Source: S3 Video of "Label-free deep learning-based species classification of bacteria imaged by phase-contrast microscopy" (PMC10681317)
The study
The authors load a mix of four bacterial species into a microfluidic chip, film single traps by phase contrast (100x oil objective), and train neural networks to name the species. Species labels come from fluorescent probes applied after filming.

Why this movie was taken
It is the Klebsiella pneumoniae (ATCC 13883) example in a set of one video per species. It shows one trap, with no fluorescent marker; the false colours appear to represent phase-contrast intensity (colour scale not given). The same trap seems to be repeated side by side, with resolution rising from left to right; the paper used 21 image widths from 3 to 52 pixels. The leftmost strip looks scrambled and may be a pixel-shuffled control, but this is not stated. Images were taken every 2 min for about 1 h (32 frames). Whether this trap received antibiotic is not stated. No clock or scale bar; original images were 33 pixels per µm.

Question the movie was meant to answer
What can be seen of the cells and their changes over time in a trap, and how does this depend on image resolution?

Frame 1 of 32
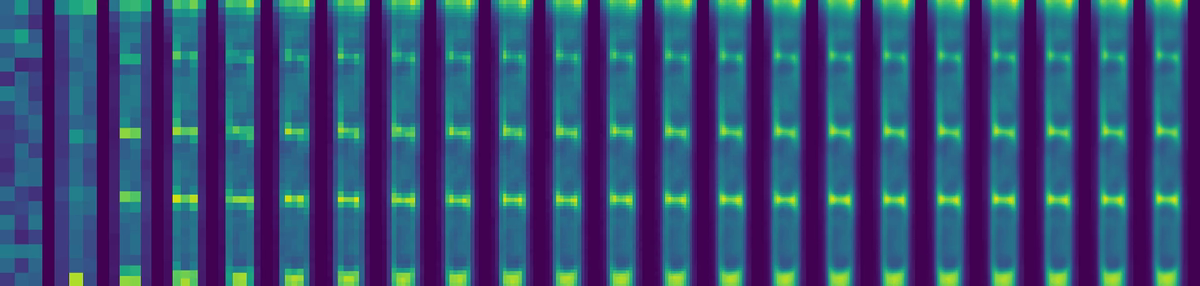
The trap holds a single file of *Klebsiella pneumoniae*, a rod-shaped, non-motile, usually encapsulated Gram-negative bacterium. In other work, such rods lengthen by inserting new wall along their sides, then the FtsZ-guided division machinery pinches them at mid-cell and builds two new poles. In good medium a cycle takes roughly 20 to 30 minutes, so an hour could cover two or so divisions. In a trap, each cell's growth pushes its neighbours along, and surplus cells leave through an open end. The movie probes whether this rhythm of growth and division, along with cell shape and internal texture, can be read without a label, and at what resolution it is lost.

About four cells now fill the trap nearly wall to wall. Three junctions divide the file. The lower two are strong and pinched in the middle, as expected where rounded poles meet and medium fills the corners, so these cells have probably finished separating. The uppermost junction is weaker, which suggests a younger division site still constricting, though tightly pressed poles would look similar. The cell bodies are fairly even inside, with no sign of lysis. The coarsest ordered copy largely loses the junctions, while slightly finer ones already mark them. One frame cannot show whether the cells are growing.

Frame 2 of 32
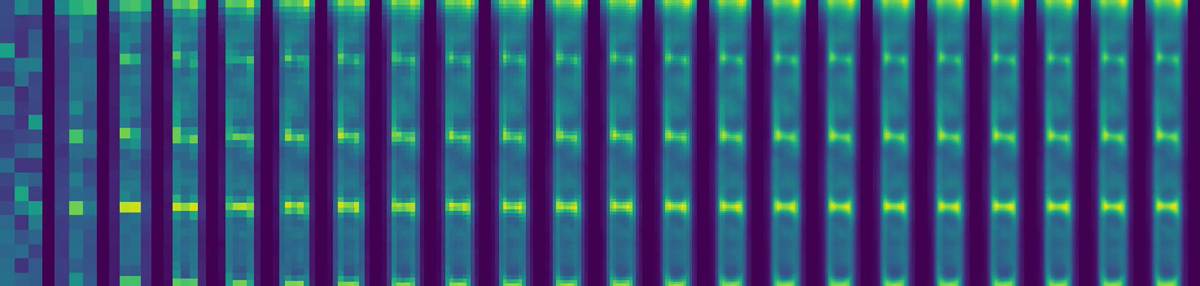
The cells are growing and pushing one another along the trap. From the upper end down, each junction has shifted farther toward the lower end: the uppermost barely moves, the lower two move clearly more, and the last cell's outer pole has been carried almost out of the imaged stretch, taking most of the bright gap below it out of view. This graded shift fits elongation spread over several cells, with each adding to the displacement of those below; the whole file sliding would move all junctions equally. The upper end is therefore probably closed or blocked, and the lower end the way out. A closely related chip holds its uppermost cell against a stop in this way, with descendants pushed down and out (PMC12416834).

The lower junctions moved about 3–4% of their distance from the upper end in 2 minutes, which, if sustained, implies doubling in roughly 35–40 minutes, though one interval gives only a rough rate. No new division site appears, and the uppermost junction remains weak.

The coarsest ordered copy now marks the lower two junctions, so my earlier remark needs qualifying: whether it shows them probably depends on where they fall on its pixel grid.

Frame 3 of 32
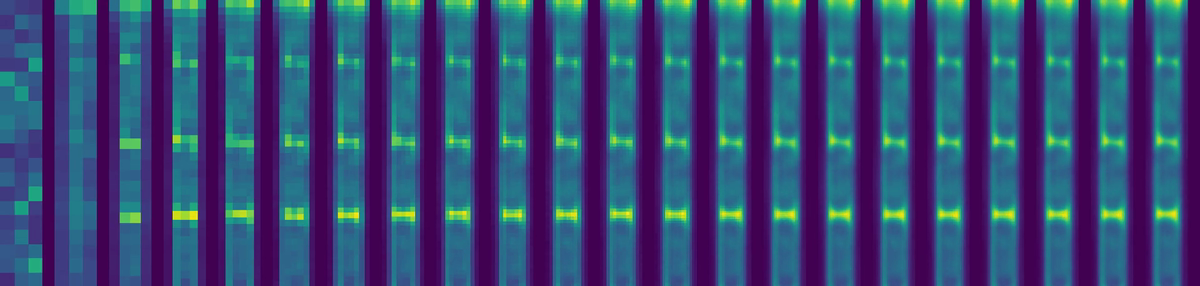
The cells keep elongating at about the same pace, so steady growth now rests on two intervals rather than one. All three junctions have moved farther toward the lower end, the uppermost least and the lowest most, each by roughly 4% of its distance from the upper end. That proportional shift fits wall being added in all the cells above the lowest junction at similar relative rates, and it keeps the 30–40 minute doubling estimate plausible. The last cell's outer pole has been pushed beyond the imaged stretch, so its full length can no longer be followed.

No cell has visibly begun a new constriction, and the uppermost junction is still weak, so it gives no sign yet of poles rounding apart.

The coarsest ordered copy has now lost the junctions while finer copies keep them; the cells have not rejoined. This supports the pixel-grid explanation: at that size, a narrow gap between poles can fall between samples.

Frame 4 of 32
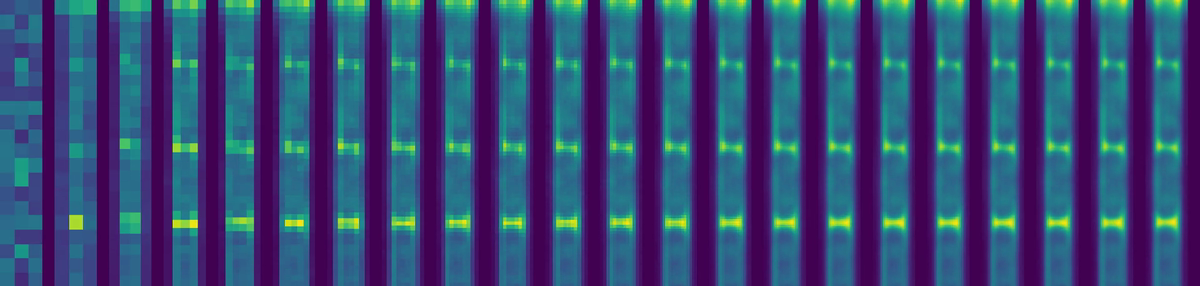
The cells continue to elongate without dividing. Each junction has again been pushed toward the lower end, the uppermost least and the lowest most, by close to 4% of its distance from the upper end. The second and third cells, bounded by junctions on both sides, have each lengthened slightly. Growth is therefore shared along the file, probably by wall insertion along each cell's sides, and after three similar intervals a doubling time near 35 minutes looks firmer.

The second cell is the longest of those fully visible, yet it shows no mid-cell pinch. FtsZ could already be assembling there, but phase contrast would not reveal it before the envelope indents.

My earlier grouping of the lower two junctions was too simple: the middle one is weaker and stronger on one side, whereas the lowest is broad and symmetrically pinched. The lowest poles are probably the most rounded and fully separated, though oblique contact could also weaken the middle junction.

The coarsest ordered copy marks the lowest junction strongly again but the middle one only faintly, further supporting the grid explanation.

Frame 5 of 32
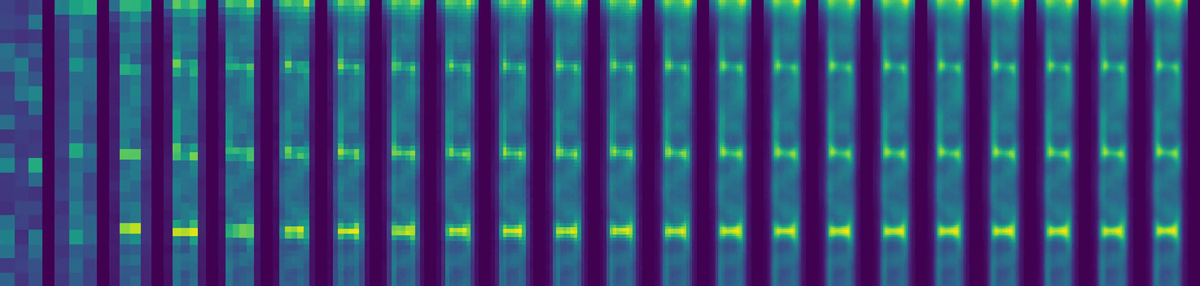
The cells keep elongating at about the same pace, and none has divided. The uppermost junction has been pushed slightly toward the lower end, the middle one farther and the lowest farthest, each by roughly 3–5% of its distance from the upper end. The second and third cells have both lengthened, the third perhaps a little more, but that difference is too small to call a real one. Steady growth across the file suggests nutrients reach these cells adequately and wall synthesis continues; whether an antibiotic is present cannot be judged from this.

Neither fully visible cell shows a mid-cell pinch, so any division machinery assembling there has not yet visibly drawn in the envelope. The middle junction now looks more even from side to side, possibly because the new poles are rounding apart, though one frame is weak evidence.

The lowest junction fades in the coarsest ordered copy while sharpening in the next finer one. These opposite changes reflect sampling, not the poles themselves.

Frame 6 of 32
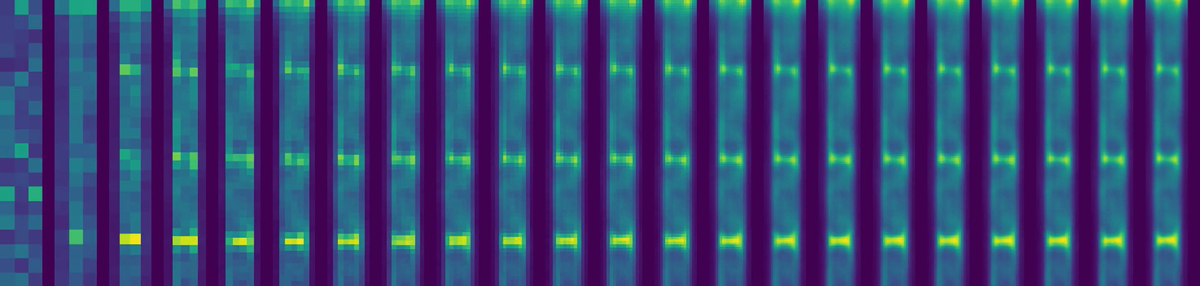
The cells keep elongating at a steady pace, and none has divided. All three junctions have again been pushed toward the lower end, by roughly 4–5% of their distance from the upper end, so a doubling time near 35 minutes still holds after five intervals. The third cell has lengthened by about 4% as its lower pole moved farther than its upper one, and its sides show no pinch.

The middle junction is now strongest at both corners and weaker in the centre. This supports two rounded poles that touch at their tips with medium filling the corners.

A darker patch sits inside the second cell's lower pole, and another inside the fourth cell's upper pole; both have travelled with those poles, so they belong to the cells. They could be dense, DNA-poor polar cytoplasm or storage material, although phase-contrast effects near a bright gap may contribute. The third cell's poles show little of this, which suggests the edge effect is not the whole explanation.

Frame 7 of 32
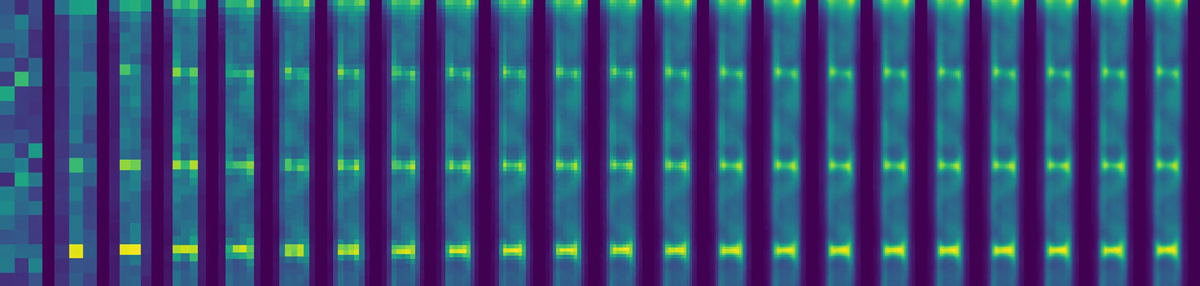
The cells keep elongating at an unchanged pace, and still none has divided. Over this interval the junctions have been pushed toward the lower end by roughly 4–5% of their distance from the upper end, and the second and third cells have each lengthened by about 3–4%. Six similar steps would compound to about a quarter more length in 12 minutes, so these cells are probably well into a cycle, yet their flanks show no mid-cell pinch. Constriction usually takes up only the later part of a rod's cycle, so this delay does not suggest a division block.

The darker patch in the second cell's lower pole has moved with the pole again, which supports a feature inside the cell, though its contents remain unknown. Only the upper part of the fourth cell is still imaged, and growth above will soon push it out of view.

The coarsest ordered copy now marks both lower junctions strongly, whereas the finest copies show little change in them, so this is again mostly grid alignment.

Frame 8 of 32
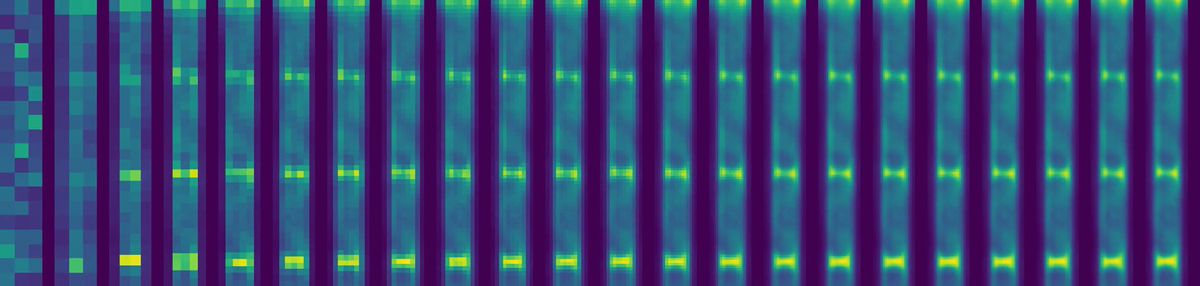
The cells keep elongating at much the same pace, and none has visibly begun to divide. All three junctions have been pushed toward the lower end by about 4–5% of their distance from the upper end, and the second and third cells have each lengthened by a similar fraction. This puts the doubling time at roughly 30–35 minutes, the faster side of the earlier range.

The second cell gives a hint of where it grows. A brighter strip along one flank has moved less than the lower pole, so cell body has probably been added between them, as expected for wall insertion along the sides. The strip's blurred ends make this tentative. It lies below mid-cell, so it is more likely a thin space between cell and trap wall than an early constriction.

The dark polar patch has travelled with its pole, and the middle junction keeps its pinched shape, so its poles show no further visible rounding.

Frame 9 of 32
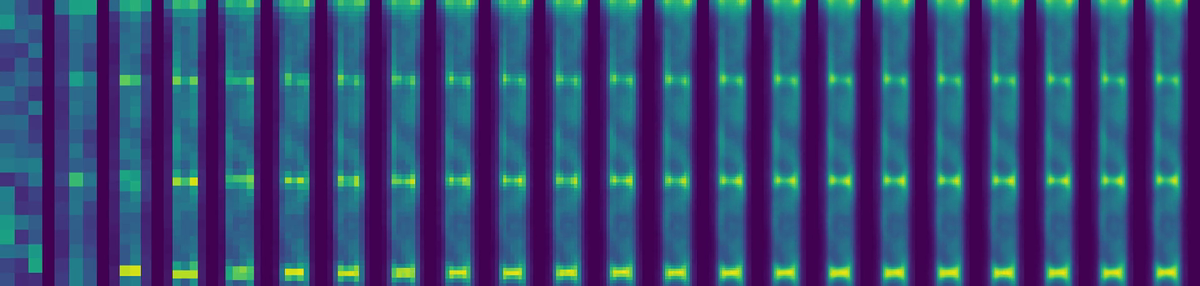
The cells keep elongating without visibly dividing, each junction again pushed toward the lower end by about 4–5% of its distance from the upper end. The second and third cells have each lengthened by about 4%.

Both of these cells carry a darker patch near mid-cell, with lighter regions on either side; it began faintly several frames ago and has deepened, most in the second cell. In E. coli, the DNA-rich nucleoid is less dense than the surrounding cytoplasm and looks lighter in phase contrast (PMC11205073), so the patches could be DNA-poor gaps between separating chromosomes, where FtsZ would assemble. The contrast is low, and no pinch yet supports that reading.

The flank strip in the second cell travels with the cell but has again moved less than the lower pole, as expected of a mark carried on a cell that is adding length along its sides. It probably marks a slight gap beside the surface.

The middle junction remains open at its corners and narrow at its centre, with no further clear rounding of its poles.

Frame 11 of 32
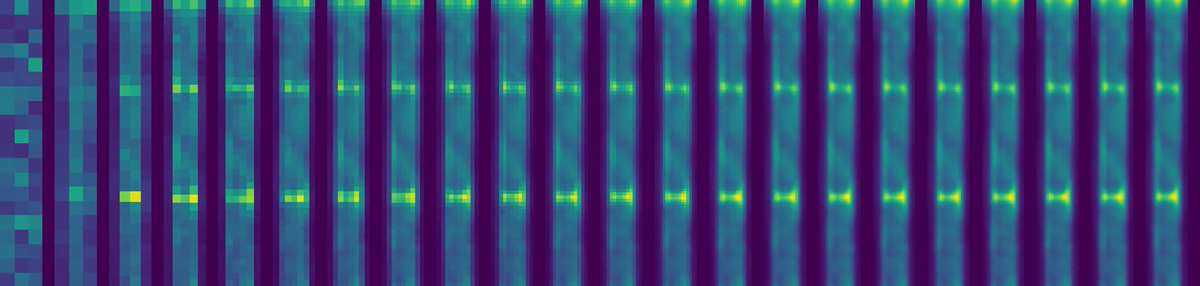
The cells keep elongating steadily, and the first cell shows the earliest hint of a furrow. Very faint spots have appeared on opposite flanks in its visible stretch, well above its lower junction, and have held their place over two frames, moving slightly with the cell. They are weak enough to need confirmation, but a pair facing each other across the cell is what an envelope just starting to draw inward would show.

Over these 4 minutes the upper two junctions each moved toward the lower end by about 9–10% of their distance from the upper end, and the second cell lengthened by a similar fraction, so a doubling time near 33 minutes still fits. This growth has pushed the lowest junction and fourth cell out of view, leaving only the second cell visible from pole to pole.

The second cell's darker patch has stayed near mid-cell as the cell lengthened. A patch that keeps this place is what a gap between two separating nucleoids would show, and it weakens the case for random texture, but the flanks there are still not pinched. The flank strip has again moved only about two-thirds as far as the lower pole, which fits a mark on a cell lengthening along its sides, though its blurred ends leave this tentative.

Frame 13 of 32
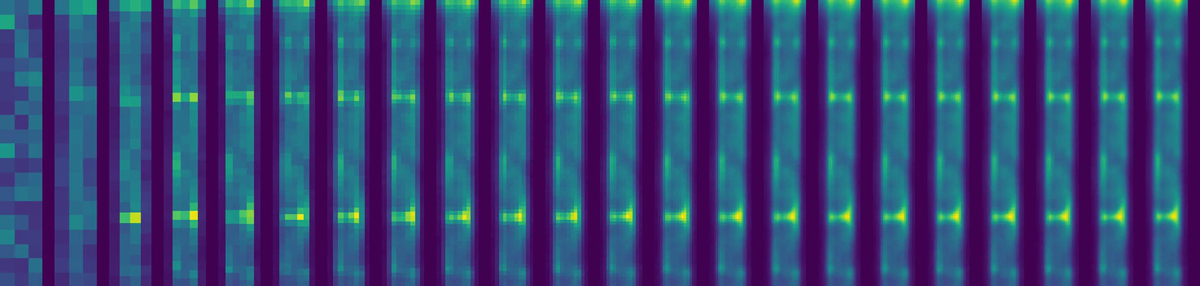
The first cell's constriction is now clear, and the third cell has begun its own. In the first, the faint spots on opposite flanks have strengthened into a distinct pair. A matching, fainter pair has appeared in the third, about half a cell length below its upper pole. These paired spots are probably medium filling a ring-shaped furrow, as expected when FtsZ-guided wall synthesis draws the envelope inward; in E. coli a rise in mid-cell phase signal likewise marks the onset of constriction (PMC9426451). They travel with the cells and persist from one frame to the next, which argues against flicker.

Both sites remain much weaker than the completed junctions, so separation has not occurred. Elongation continues meanwhile: the second cell has lengthened by about 9% in 4 minutes, a doubling time near 31 minutes.

The second cell's one-sided flank strip has become shorter and brighter, and now lies closer to the dark mid-cell patch. I was too quick to favour a simple wall gap; an early, uneven constriction is now also possible, but the opposite flank lacks a clear partner.

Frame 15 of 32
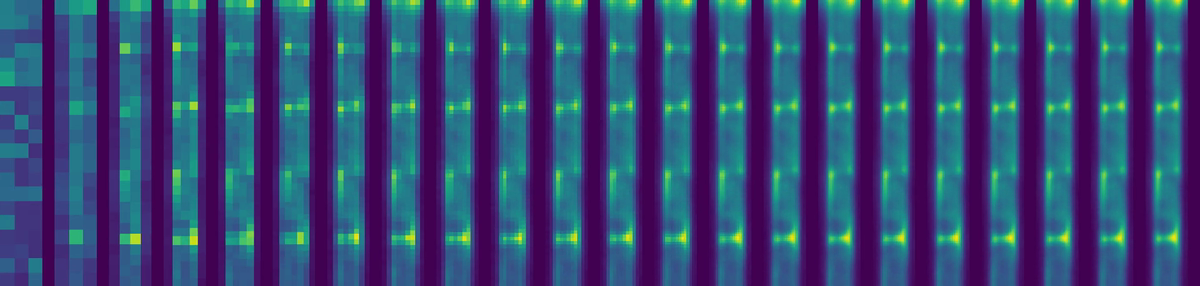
The first cell is moving through constriction and the second has now clearly started its own. In the first cell, the mid-cell spots have strengthened stepwise, one flank ahead of the other, and a faint band now links them. New poles are probably forming there as septal wall synthesis closes the furrow, but whether the cytoplasm is already divided cannot be seen.

In the second cell, a spot has appeared opposite the upper end of the flank strip, faintly at first and then more clearly. The pair lies near mid-cell, beside the dark patch, which supports its reading as a DNA-poor division zone. I no longer favour a wall gap alone at this site: the upper end of the strip probably marks an uneven furrow, its tail a space beside the lower future daughter.

Elongation continues during constriction, the second cell gaining about 10% in 4 minutes. This growth has pushed the third cell's furrow out of view, so its division cannot be followed.

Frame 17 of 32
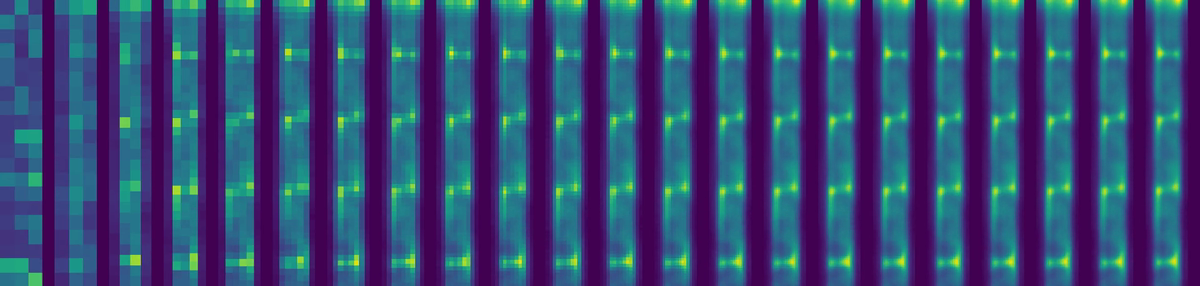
The second cell's furrow has advanced quickly. The spot on its later-starting flank has strengthened in each frame, and a band now links both flanks, making the site look much like the uppermost junction. Septal wall synthesis is probably close to forming two new poles, though whether the cytoplasm is already divided remains unseen. The furrow divides the cell almost equally, and both halves have lengthened by about 9–10% in 4 minutes, so growth continues on both sides. The first cell's furrow started earlier but has changed less.

The second cell has also shifted its posture. The uppermost junction, which earlier slanted slightly one way, has swung past square and now slants clearly the other way, with a bright space opening below it along one flank. The space beside the second cell's lower half lies below the furrow on that same flank, while its other end borders a wide gap on the opposite flank. These spaces suggest that the second cell and its halves sit tilted, perhaps pushed askew by growth in a narrow trap. Tilt could also explain why the furrow looks oblique and uneven, so I should not attribute its asymmetry to constriction alone.

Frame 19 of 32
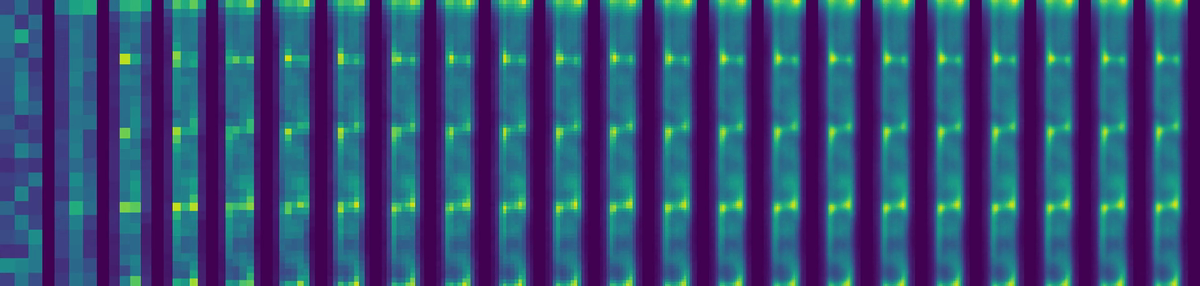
The second cell's halves now look close to being two daughters. Their furrow has become stronger at both corners, most on the flank that lagged, while staying narrow at its centre, as expected if septal wall synthesis has shaped two rounding poles. The daughters still touch, and whether their cytoplasm is separate cannot be seen. The first cell's furrow has changed little, though its lower half has lengthened by roughly 9% in 4 minutes. The junctions have moved by a similar fraction, so growth has not paused for division.

This new junction is now stronger than the uppermost one, present since the start, which has dimmed at its centre and one corner while tipping. I was wrong to suggest that the uppermost might be a younger site still constricting: it more likely joins tightly or obliquely pressed poles, so junction strength does not simply report age.

Both daughters now carry a darker zone near the middle, a sharp band in the lower and a fainter patch in the upper. They might be gaps between nucleoids already separating for the next division, which rapidly growing rods can start early, but the flanks there show no furrow.

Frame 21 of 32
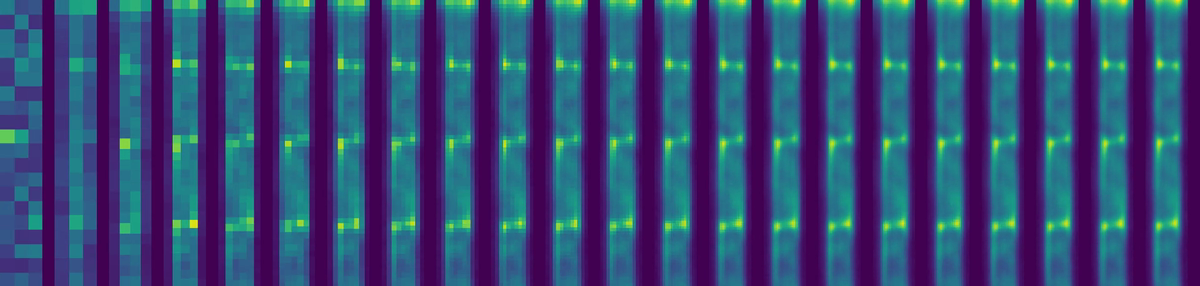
The file has moved from visibly building poles to plain elongation. The second cell's furrow, which had been changing quickly, has now levelled off and keeps bright corners and a narrow centre. This plateau fits poles that are nearly finished, with the remaining rounding slow or held back by contact, though separation of the cytoplasm is still unproven. The first cell's furrow is still uneven, but its lagging flank has strengthened, so its poles are probably still taking shape.

Growth continues in the new cells: the first cell's lower half and the second cell's upper daughter each lengthened by about 8% in 4 minutes, and the junctions moved by roughly 9–11% of their distance from the upper end. A doubling time of 30–35 minutes still fits. This growth has pushed the middle junction, and with it the lower daughter's far pole, out of view.

The lower daughter's dark band has travelled with it, keeping its place roughly half a cell length below the new pole, so it is not flicker. A similar patch has appeared midway along the first cell's lower half, while the upper daughter's has weakened. They could be nucleoid gaps, but the flanks remain unpinched. At this growth rate, I would not expect new furrows until near the end of the movie.

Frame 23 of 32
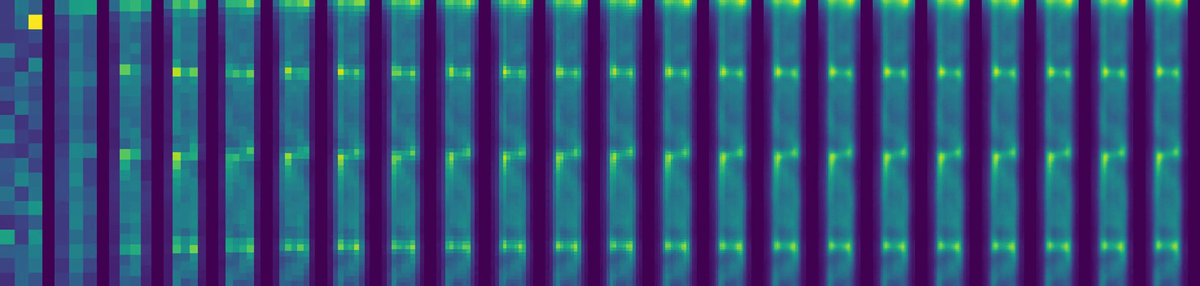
The daughters of the second cell have settled into straighter alignment while continuing to elongate. Their junction was oblique, became less so, and now runs squarely across the trap, because the flank that lay higher has moved farther than the other. A finished septum would not normally be rebuilt this way, so the tilt I suspected was probably in the cells' posture. Growth along a narrow trap, or looser contact between rounding poles, may have let them realign. This looks like a pair of hinged poles, but does not prove that they have separated. The uppermost junction remains oblique, with its side gap, so the straightening is local.

The first cell's lower half has lengthened by about 9% and the second cell's upper daughter by about 10% in 4 minutes, keeping growth at or slightly above its earlier rate. The former keeps a faint dark patch near mid-cell, possibly a nucleoid gap, whereas the latter's patch has nearly faded. No flank there is pinched, so the next division remains unseen.

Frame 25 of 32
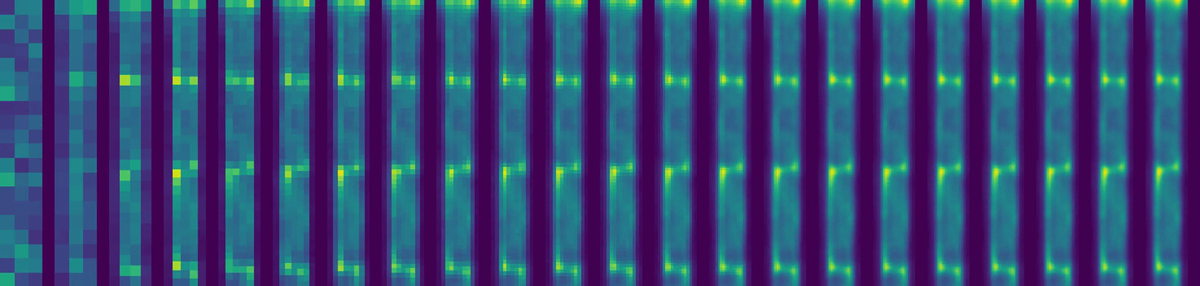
The second cell's two daughters are still shifting against each other as they grow, so I was too quick to call them settled. Their junction did not stop once it ran square: the flank that had lagged higher kept moving farther and now lies slightly lower than its partner. A small continued pivot like this suggests two rounded poles in flexible contact, but it does not prove that they have separated. The upper daughter's end junctions now slant in opposite directions, with its shorter flank on the side of the gap. It may be slightly bent under compression, though oblique contacts alone could give this shape.

Growth has not slowed: the first cell's lower half and the second cell's upper daughter lengthened by about 8–9% in 4 minutes. The first cell's lower half keeps its dark patch near mid-cell. Its persistence makes flicker unlikely and fits a gap between nucleoids, but no flank there is pinched.

The first hints of another round are appearing elsewhere. The first cell's upper half has gained a very faint pair of spots on opposite flanks, and the upper daughter a faint spot on one flank near its middle. Both are weak enough to need confirmation.

